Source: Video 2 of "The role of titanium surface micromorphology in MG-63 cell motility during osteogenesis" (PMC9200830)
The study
The authors ask how the surface micromorphology of acid-etched titanium relates to the movement and attachment of MG-63 osteoblast-like cells. They built a tissue-on-chip from decellularised dog alveolar bone, a titanium sheet and PDMS. Sheets were etched with H3PO4 + NaF (group T) or with H2SO4 + HCl (group C).

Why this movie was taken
MG-63 cells, membrane-labelled with the fluorescent dye PKH26, were pumped as a suspension through the chip at 9.0 µL/min and recorded with a particle tracking velocimetry system. This single-panel movie appears to be a motion vector diagram computed from such a recording: white objects on black are presumably thresholded labelled cells, and red arrows are presumably local velocity vectors. From the file order it is probably the group T chip, but no label in the frames confirms this. The bone and titanium are not labelled. Frame interval, clock and scale are not given; the whole recording session lasted 90 min, but the span of this clip is not stated.

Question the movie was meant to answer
How fast and in which directions do the cells move as they pass through the chip with this titanium surface?

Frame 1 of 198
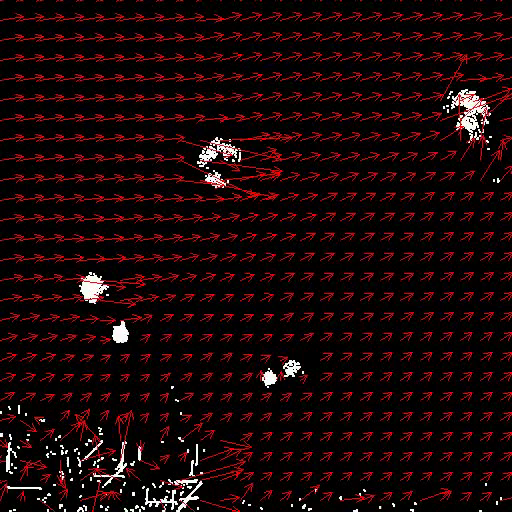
MG-63 osteoblast-like cells are being carried in suspension through a chip that stands in for the bone-implant interface, with decellularised alveolar bone facing acid-etched titanium. Pumped cells are normally round and ride the medium, slowing near walls where flow falls. To stay, a cell must touch a surface long enough for integrins to bind adsorbed proteins such as fibronectin, and those bonds must withstand the drag. Etched roughness could alter both the local flow and the available contact area, so the experiment asks how cells travel past this surface.

At the start, most cells seem to be in transit and sparse: a handful of compact bodies, single cells or small clumps, lie well apart. The crescent-shaped, broken one carries long downstream vectors, while the one farthest downstream has steeply deflected vectors, suggesting an oblique path. What looks like a close pair is probably one cell: the unprocessed companion recording of the same field shows a single cell there, imaged over a textured solid (bone or metal, unlabelled) just inside its edge, and nothing at the partner's place. Its tiny vectors make it slow or perhaps held; one frame cannot establish attachment. The even vectors across cell-free space are probably interpolated, so they hint at the general flow without measuring it. The speckled corner lies within that solid, so its conflicting vectors probably come from surface texture crossing the threshold, not from cells swirling.

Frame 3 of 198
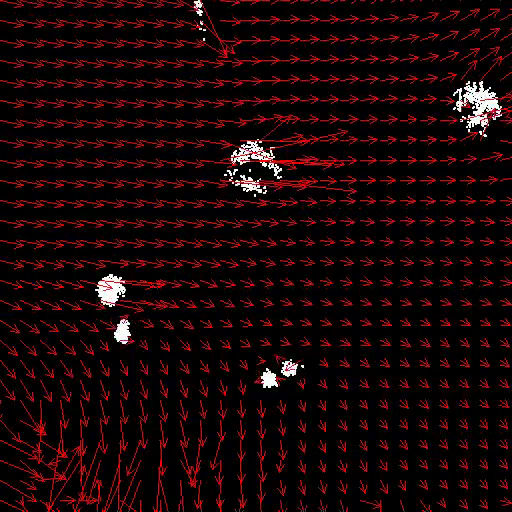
The MG-63 cells are moving at very different speeds, as expected if they ride different layers of a laminar flow, fast in mid-channel and slow near a wall. The hollow, broken cell or clump travels farthest downstream; the rounder one behind it covers about half that distance, while that one's smaller neighbour barely advances. The companion recording places that neighbour little more than its own width from the edge of the textured solid, so its slowness fits near-wall flow. The cell over the solid's edge stays in place, probably near or touching the surface, although so short a hold cannot show integrin-mediated adhesion. The fast object opens into a wide ring, which could be PKH26-rich membrane but is more probably a defocused cell, at another depth than the compact, slow ones; the companion recording shows it as a blurred ring throughout.

The farthest-downstream body drifts obliquely at about a third of the ring's pace, so its deflected vectors were at least partly real. The corner speckle has vanished although the solid has not moved, so its texture lies near the detection threshold. Vectors in nearby empty space have swung around without any cell following them, so they do not report real flow.

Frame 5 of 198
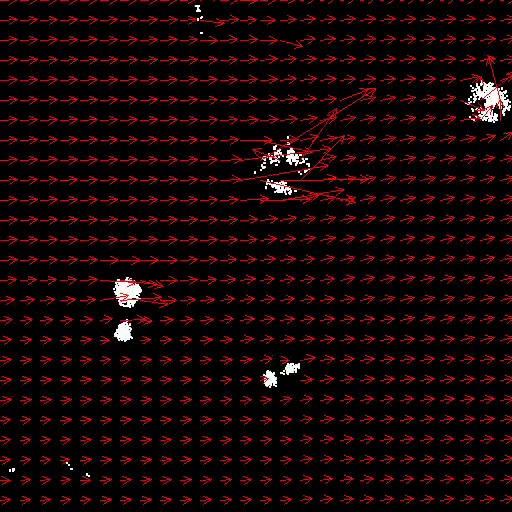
The MG-63 cells are still passively carried, each keeping its own pace, as expected in steady laminar flow. The ring-shaped body again goes farthest and the rounder cell about half that distance, in nearly equal steps rather than the stop-and-go of cells catching on a wall. The rounder cell has now drawn level with and just passed its nearly stationary neighbour without towing it. They pass side by side, farther and nearer to the edge of the textured solid, which may be enough to explain their different speeds; a difference in depth may add to it. Osteoblast-lineage cells can bind each other through cadherins, but that needs contact and time.

The downstream body keeps drifting obliquely, at roughly two-fifths of the ring's pace. It too is hollow yet slow, so an open outline does not by itself mark fast flow; it could lie near the opposite wall. The cell over the solid's edge shifts no more than its outline flickers: near a surface perhaps, adhesion unproven. The ring's fanned vectors probably follow its breaking thresholded rim, not membrane spreading.

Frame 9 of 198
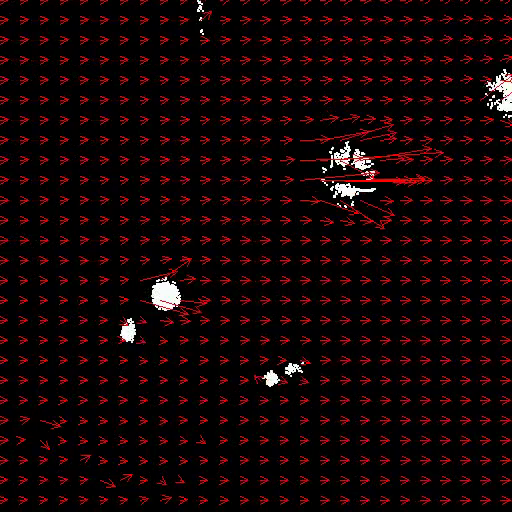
The MG-63 cells are still being carried at steady individual speeds, which fits passive transport in laminar flow better than crawling or repeated catching on titanium. The ring-shaped cell or clump advances farthest, and the rounder cell makes nearly equal steps at about three-fifths of its pace. The rounder cell has left its smaller neighbour behind without stretching or slowing, so nothing visibly tethers them. That neighbour creeps forward at roughly an eighth of the rounder cell's speed: it is not firmly anchored and, lying close to the edge of the textured solid, probably rides slow near-wall flow. The cell over that edge hardly shifts, so weak contact remains possible but unproven.

The body leaving downstream averages about three-tenths of the ring's speed and drifts slightly sideways, perhaps following a local streamline. Vectors in cell-free space lengthen and shorten while the cells keep pace, so they do not show pulsing flow.

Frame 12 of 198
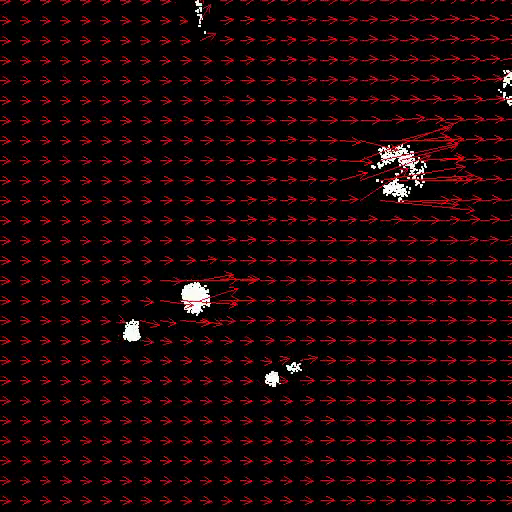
The MG-63 cells remain passive passengers, and their speed differences persist, as steady laminar flow would produce if each cell keeps to its own layer. The ring-shaped cell or clump and the rounder cell both advance in roughly even steps, the latter still at a little over half the ring's pace, so neither shows the pause and release expected of a cell briefly binding the titanium or bone. The rounder cell's outline wavers and recovers, which is threshold flicker rather than spreading.

Its former neighbour keeps creeping at about a ninth of its speed, consistent with near-wall transport or rolling. The cell over the edge of the textured solid barely shifts; integrin attachment remains unproven. A thin strand at the field's margin stays in place too, but the companion recording shows no labelled object there, so it is probably left by background subtraction rather than a held cell. The slow downstream body continues out of view. Vectors in cell-free space have lengthened most on the ring's downstream side, supporting interpolation from that cell rather than accelerating flow.

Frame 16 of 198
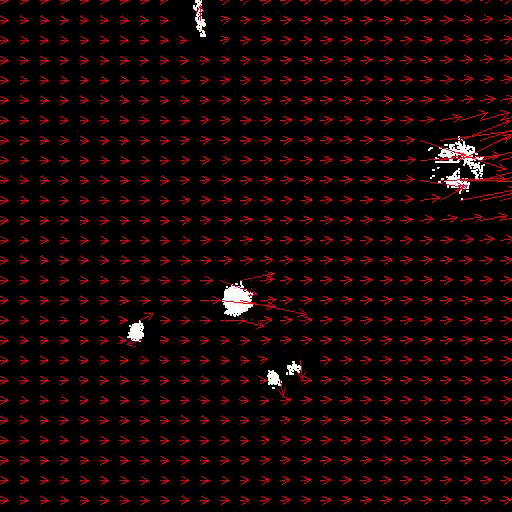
The MG-63 cells are still sorted by how strongly the medium carries them, and none visibly changes from drifting to held. The rounder cell advances in almost equal steps and keeps its compact outline, as a suspended cell would; a cell catching on titanium or bone should stall. It now covers about seven-tenths of the distance the ring-shaped body does, up from a little over half. The ring may be slowing slightly, but its ragged rim makes its centre too uncertain to be sure.

The small trailing cell still creeps at about a ninth of the rounder cell's speed, near the edge of the textured solid. The cell over that edge advances at most about a thirtieth as fast as the rounder cell, and its erratic vectors follow outline flicker. Such slow movement fits surface contact, but does not demonstrate integrin adhesion. Its apparent partner and the marginal strand stay fixed, as subtraction remnants would. The slow downstream body has left.

Vectors in empty space shortened while the ring kept moving, so interpolation from the ring cannot be the whole explanation; they still give no evidence of slowing flow.

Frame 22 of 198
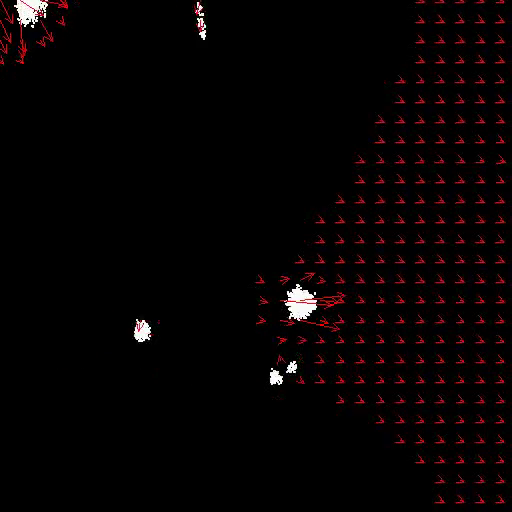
The MG-63 suspension is turning over: the ring-shaped cell or clump is swept out downstream without stalling while a new cell enters from the upstream margin. Only part of the newcomer is visible, but its leading edge moves obliquely, and more slowly than the rounder cell. The local flow there is therefore probably not parallel to the main stream, perhaps steered by uneven bone or the channel edge; active crawling would be far too slow unless the frame intervals are long.

The rounder cell passes the cell over the solid's edge at even speed and stays compact, still freely suspended. The small trailing cell creeps at about a tenth of its pace. The edge cell has now gained about a quarter of its own width since the start, roughly a thirtieth of the rounder cell's pace, so it is very slow but not anchored: rolling or weak contact is plausible, adhesion unproven. Its apparent partner and the marginal strand stay put, as subtraction remnants would.

Vectors disappear from much of the cell-free space only after the ring has gone, although the remaining cells keep moving, so this does not mean the flow has stopped.

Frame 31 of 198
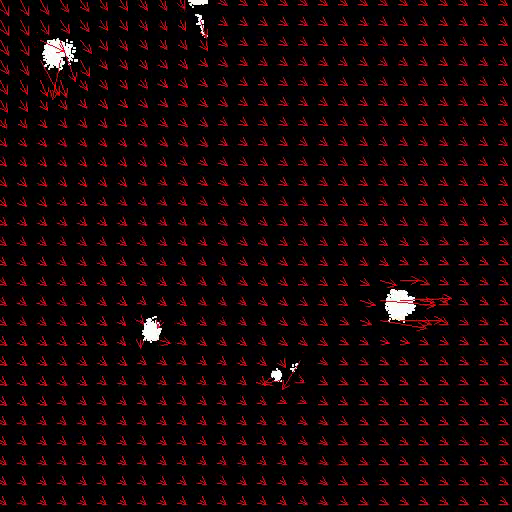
The newcomer's oblique path now looks like genuine transport: the whole MG-63 cell or clump is in view and keeps heading more across the channel than along it, at a little over half the rounder cell's speed. It is probably riding a local stream turned by the inlet, bone or a channel edge, and has not yet bent into the main direction. Its compact outline and even steps fit suspension rather than crawling or catching.

The rounder cell holds its pace along the main stream, and the small trailing cell still creeps at about a tenth of that speed. The cell over the solid's edge keeps inching downstream while its apparent partner dwindles, so surface contact is plausible and adhesion unproven. Another body is edging into view at the margin, in line with the strand, which almost drops out and returns; the companion recording shows only the body, so the strand is not a second cell.

Vectors refilled the cell-free space abruptly without a new fast cell, while the cells kept pace, so they still do not show a flow surge.

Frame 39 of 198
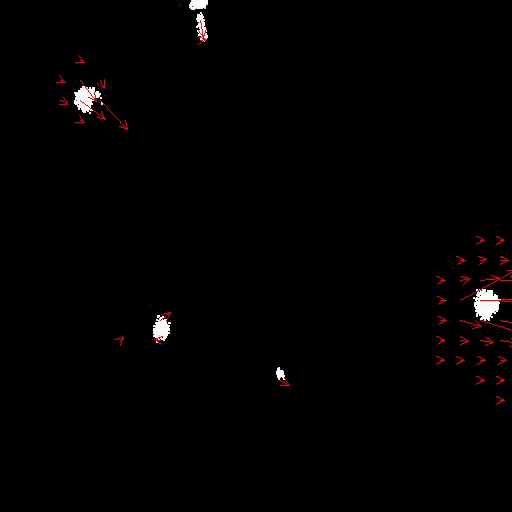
The crosswise MG-63 newcomer may be starting to join the main stream: its along-channel advance grows while its crosswise drift stays about the same, although its ragged outline makes the bend tentative. It travels at roughly six-tenths of the rounder cell's speed without stalling, which fits a suspended cell following a curved streamline better than one catching on titanium or bone.

The rounder cell nears the downstream exit in even steps, still compact, so its whole passage shows no visible capture. The small trailing cell keeps creeping at about a ninth of that speed, as near-wall transport would allow.

The cell over the solid's edge keeps its slight but consistent downstream shift and also inches outward, toward the open channel. It is perhaps rolling or weakly held rather than firmly anchored; its apparent partner flickers out.

The marginal body edges in barely at all, and the strand ahead of it regains its signal in place. Vectors vanish from most cell-free space while the cells keep moving, so flow has not stopped.

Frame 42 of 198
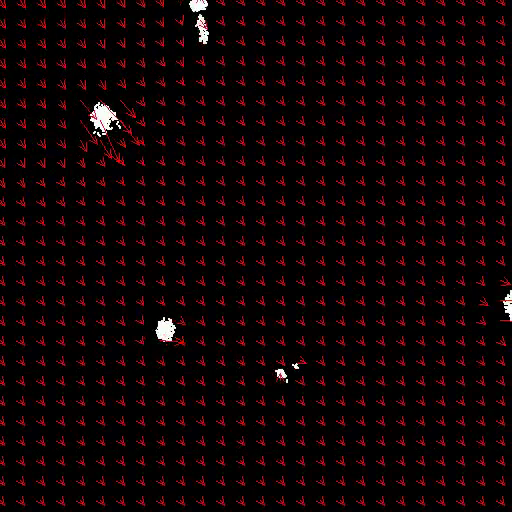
The MG-63 suspension is losing its main-stream traveller as the next cell moves in: the rounder cell is partly out of view downstream after even steps, so it has crossed the field with no visible capture by titanium or bone.

The oblique newcomer now advances almost as far along the channel as across it, which modestly supports a bend toward the main stream. Its pace is roughly eight-tenths of the rounder cell's, up from six-tenths, perhaps because it is entering faster fluid, but its fraying outline makes its centre uncertain. The fraying is probably threshold or focus flicker, not membrane spreading.

The small trailing cell still creeps at about an eighth of the rounder cell's speed. The cell over the solid's edge and the marginal body shift no more than flicker over so few frames; near-wall contact remains plausible, adhesion unproven. The edge cell's apparent partner returns only as a speck.

Vectors refill the cell-free space and swing between diagonal and along-channel while the rounder cell keeps straight, so they do not show the stream changing direction.

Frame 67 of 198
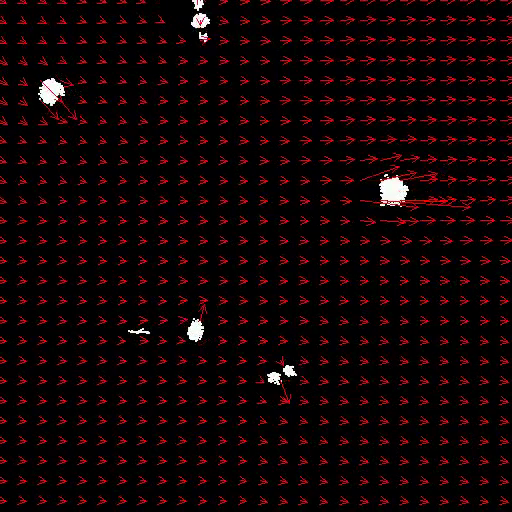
The oblique MG-63 traveller has now joined the main stream, confirming the tentative bend: its crosswise drift fades to nothing while its pace rises about one and a half times, then levels off. It now outpaces the departed rounder cell by about a quarter and stays compact, so it has probably been swept into faster fluid away from a wall, with no sign of catching on titanium or bone.

A second cell enters from the same upstream corner on a similarly oblique course, supporting a local curved streamline there rather than cell-driven movement.

The trailing cell keeps creeping. The cell over the solid's edge drifts at about a quarter of its speed, so rolling or loose contact fits better than firm adhesion. Its downstream partner has dropped out and a different, fixed signal appears behind it, on ground it has already crossed; the companion recording shows nothing at either place, so both are probably subtraction remnants along this slow cell's track. The marginal body creeps crosswise over the strand, which now shows on both sides of it. A thin streak behind the trailing cell lies on that cell's earlier path and is probably another remnant.

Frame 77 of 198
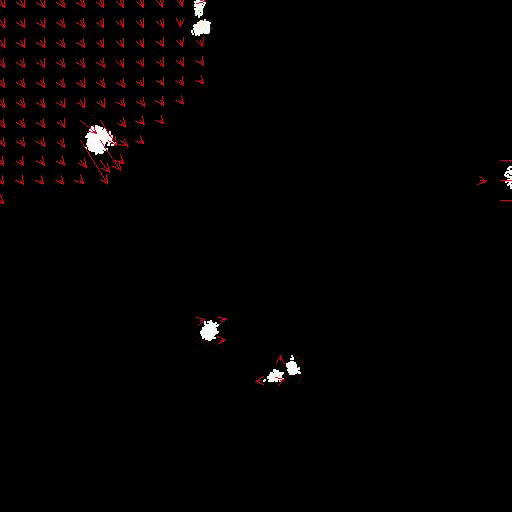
The MG-63 suspension is turning over again: the fast traveller is swept out while the next cell follows a similar curved route. The traveller covers the rest of its passage without stalling, so nothing suggests capture by titanium or bone. Its crosswise drift now reverses weakly, at about a tenth of its downstream advance, probably because its streamline still curves.

The follower at first moves more across the channel than along it, then slightly more along, because its along-channel pace grows while crosswise drift holds steady. Two cells in succession make a local bend in the flow the better explanation. It travels at just over half the traveller's speed.

The small trailing cell creeps at about a tenth of that speed, and the cell over the solid's edge drifts slower still, consistent with near-wall transport or loose contact. The marginal body keeps creeping inward and now covers the strand's free end, while the strand reappears on its margin side; the fixed remnant is being covered and uncovered by a moving cell. The thin streak flickers in place rather than travelling.

Most cell-free vectors vanish without the cells stopping.

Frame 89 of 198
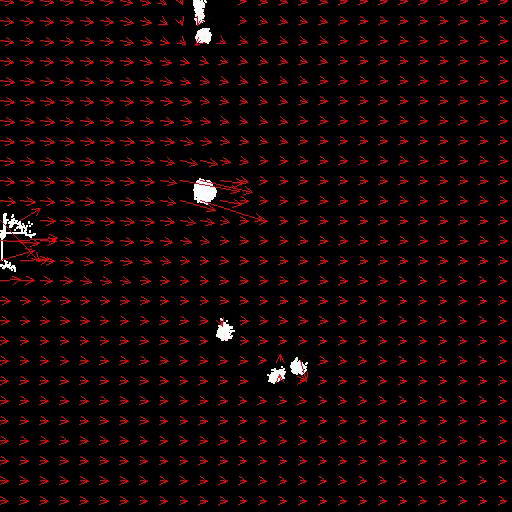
The second MG-63 cell to take the oblique route is bending into the main stream, repeating its predecessor's course and strengthening the case for a fixed curve in the flow. Its along-channel pace nearly doubles while its crosswise drift eases only slightly, raising its overall speed about one and a half times; it stays compact without stalling, so it is probably drawn into faster fluid rather than held by titanium or bone.

A broad, broken, ring-like body begins entering farther from that corner, probably another defocused cell or clump. Vectors fill the field as it appears, but earlier refills came without a newcomer, so this shows neither its influence nor a flow surge.

The trailing cell creeps at about a seventh of the curving cell's speed. The cell over the solid's edge drifts slower still, leaving behind the fixed signal upstream, which is probably a remnant rather than a bound partner.

At the margin, the compact body continues its crosswise creep, and more of the fixed strand is uncovered behind it. The thin streak drops out, as a remnant on the trailing cell's old path might.

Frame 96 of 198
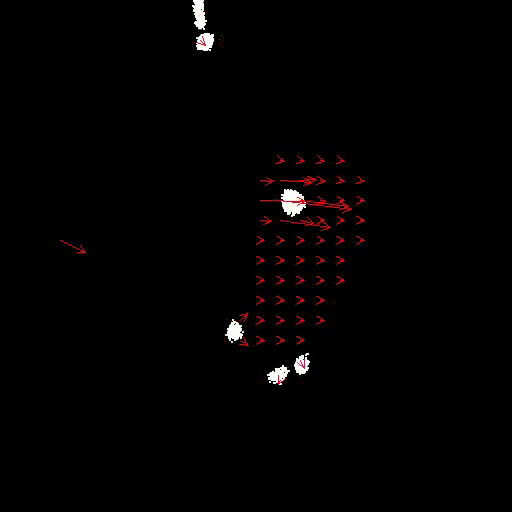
The second MG-63 cell on the oblique route has now settled into the main stream. It advances in nearly equal downstream steps while its crosswise drift fades, repeating its predecessor's path. Its compact outline and lack of any stall fit a suspended cell that has reached a steady flow layer, with no sign of capture by titanium or bone.

The broken, ring-like body moves downstream at roughly three-quarters to four-fifths of that pace as it dwindles to specks, then drops out, leaving a lone vector. The companion recording shows its blurred ring still drifting downstream, so it has merely fallen below threshold; neither lysis nor attachment has occurred.

The small trailing cell creeps at about a ninth of the fast cell's speed, and the cell over the solid's edge inches on at about a third of the trailing cell's pace. At the margin, the compact body creeps inward alone: the elongated signal behind it only seems to follow, because the departing cell uncovers more of a fixed remnant.

Cell-free vectors vanish and return while the ring's fragments are still present, so its presence does not by itself determine whether the field is filled.

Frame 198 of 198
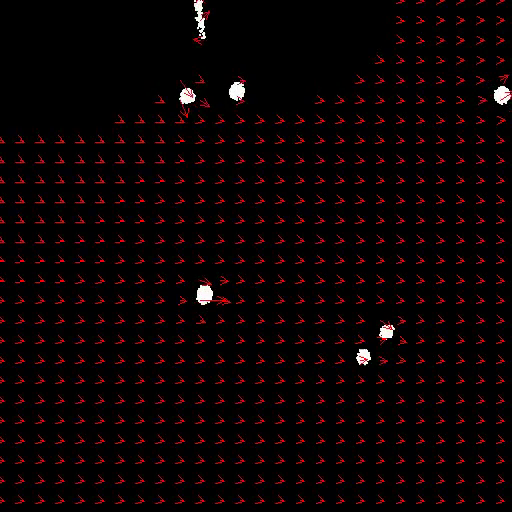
The MG-63 suspension keeps turning over, and even its slowest cells prove mobile. The second oblique traveller exits near frame 114 at nearly unchanged pace, with the same weak reverse drift as its predecessor. A two-lobed body enters crosswise near frame 107 and resolves into two separate cells by about frame 121. Both curve into nearly the same lane, but the leader runs almost twice as fast and exits near frame 165; the follower is at the exit by the end. Neighbours in one lane at such different speeds probably ride at different depths. Another cell enters near frame 146 on almost the rounder cell's old line, at under half its pace.

The small trailing cell overtakes the edge cell near frame 170. Both speed up, the edge cell from about 0.5 to 0.8 pixels per frame as it moves from over the solid to its boundary, so they probably roll or drift near the wall rather than adhere. The marginal body creeps on and begins to bend downstream, and one more cell enters crosswise beside it near frame 170. The strand and the signal behind the edge cell are fixed remnants; the latter fades out.

The ring's fragments reappear until frame 107, so it had not stopped. No cell is seen switching from transport to attachment.

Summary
In this chip, medium carries suspended MG-63 cells between bone and etched titanium. Drag and each cell's position in the flow probably set its speed; capture would require wall contact and integrin bonds that withstand drag. No frame interval is given, so times are frames.

From frames 1 to 12, a ring-shaped cell or clump, a rounder cell and a small cell advance at roughly 16:9:1, as different laminar layers would produce. The ring leaves near frame 21, the rounder cell after frame 42. Two cells entering obliquely bend downstream, accelerate and exit near frames 77 and 114. A two-lobed body entering near frame 107 separates into two cells that take a similar bend at different speeds. The small cell creeps throughout, about one to one and a half of its own widths from the edge of a textured solid (bone or titanium, unlabelled) seen in the unprocessed companion recording.

The apparent close pair is one cell, imaged over that solid near its edge, which creeps continuously from frame 1 to 198. Its neighbours, the marginal strand and a thin streak have no counterpart in the companion recording and lie along the paths of slow cells, so they are probably background-subtraction remnants. No mobile cell is seen becoming firmly attached. A stationary fluorescent spot in the companion recording is almost entirely absent here, so firmly attached cells could be missed.

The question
Partly answered. Relative speeds and directions are readable, but without a scale or frame interval no absolute velocity is. In pixels per frame, the ring moves about 16, main-stream compact cells 4 to 13, the small cell 1.0 to 1.8 and the cell at the solid's edge 0.3 to 0.9. Most fast movement is along the channel; cells entering crosswise curve into it (frames 23–67, 48–96 and 107–150). Displacements are the evidence; arrows in cell-free space appear and vanish while cells keep moving. The movie neither confirms this is group T nor compares surfaces, and cannot link any motion to titanium micromorphology. In another bone-derived line on titanium, the roughness giving best adhesion shifted toward smoother surfaces under shear (PMC5192513), so static attachment need not predict capture in flow.

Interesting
First, both near-wall cells speed up: the small cell averages 1.0 pixels per frame to frame 31, 1.2 to frame 77 and 1.5 thereafter; the edge cell rises from 0.3 to 0.7 or more. A general rise in flow is unlikely for the first part, because two cells on the same route reach similar speeds (13.2 and 12.8) in frames 67–74 and 96–110. They could be rising from the wall, losing weak bonds, or entering faster flow downstream. Confident about the acceleration, not its cause. Depth-resolved tracking with tracer beads, with and without integrin-blocking antibodies, would separate these.

Second, at least four cells follow nested curved routes and accelerate, so local geometry probably steers where cells meet the surface. Fairly confident about the curve, not its cause. Map the flow with beads, then compare with bone relief and later attachment sites.

Third, cells in nearly the same lane can differ about twofold in speed: the two from the two-lobed body, and a late cell moving at under half the rounder cell's pace. Depth is the likely reason. The fastest bodies are often defocused rings, though the slow hollow body in frames 1–12 is an exception, so apparent size reflects focus and thresholding as well as cell size. Moderate confidence. Confocal imaging of size-sorted cells could test it.

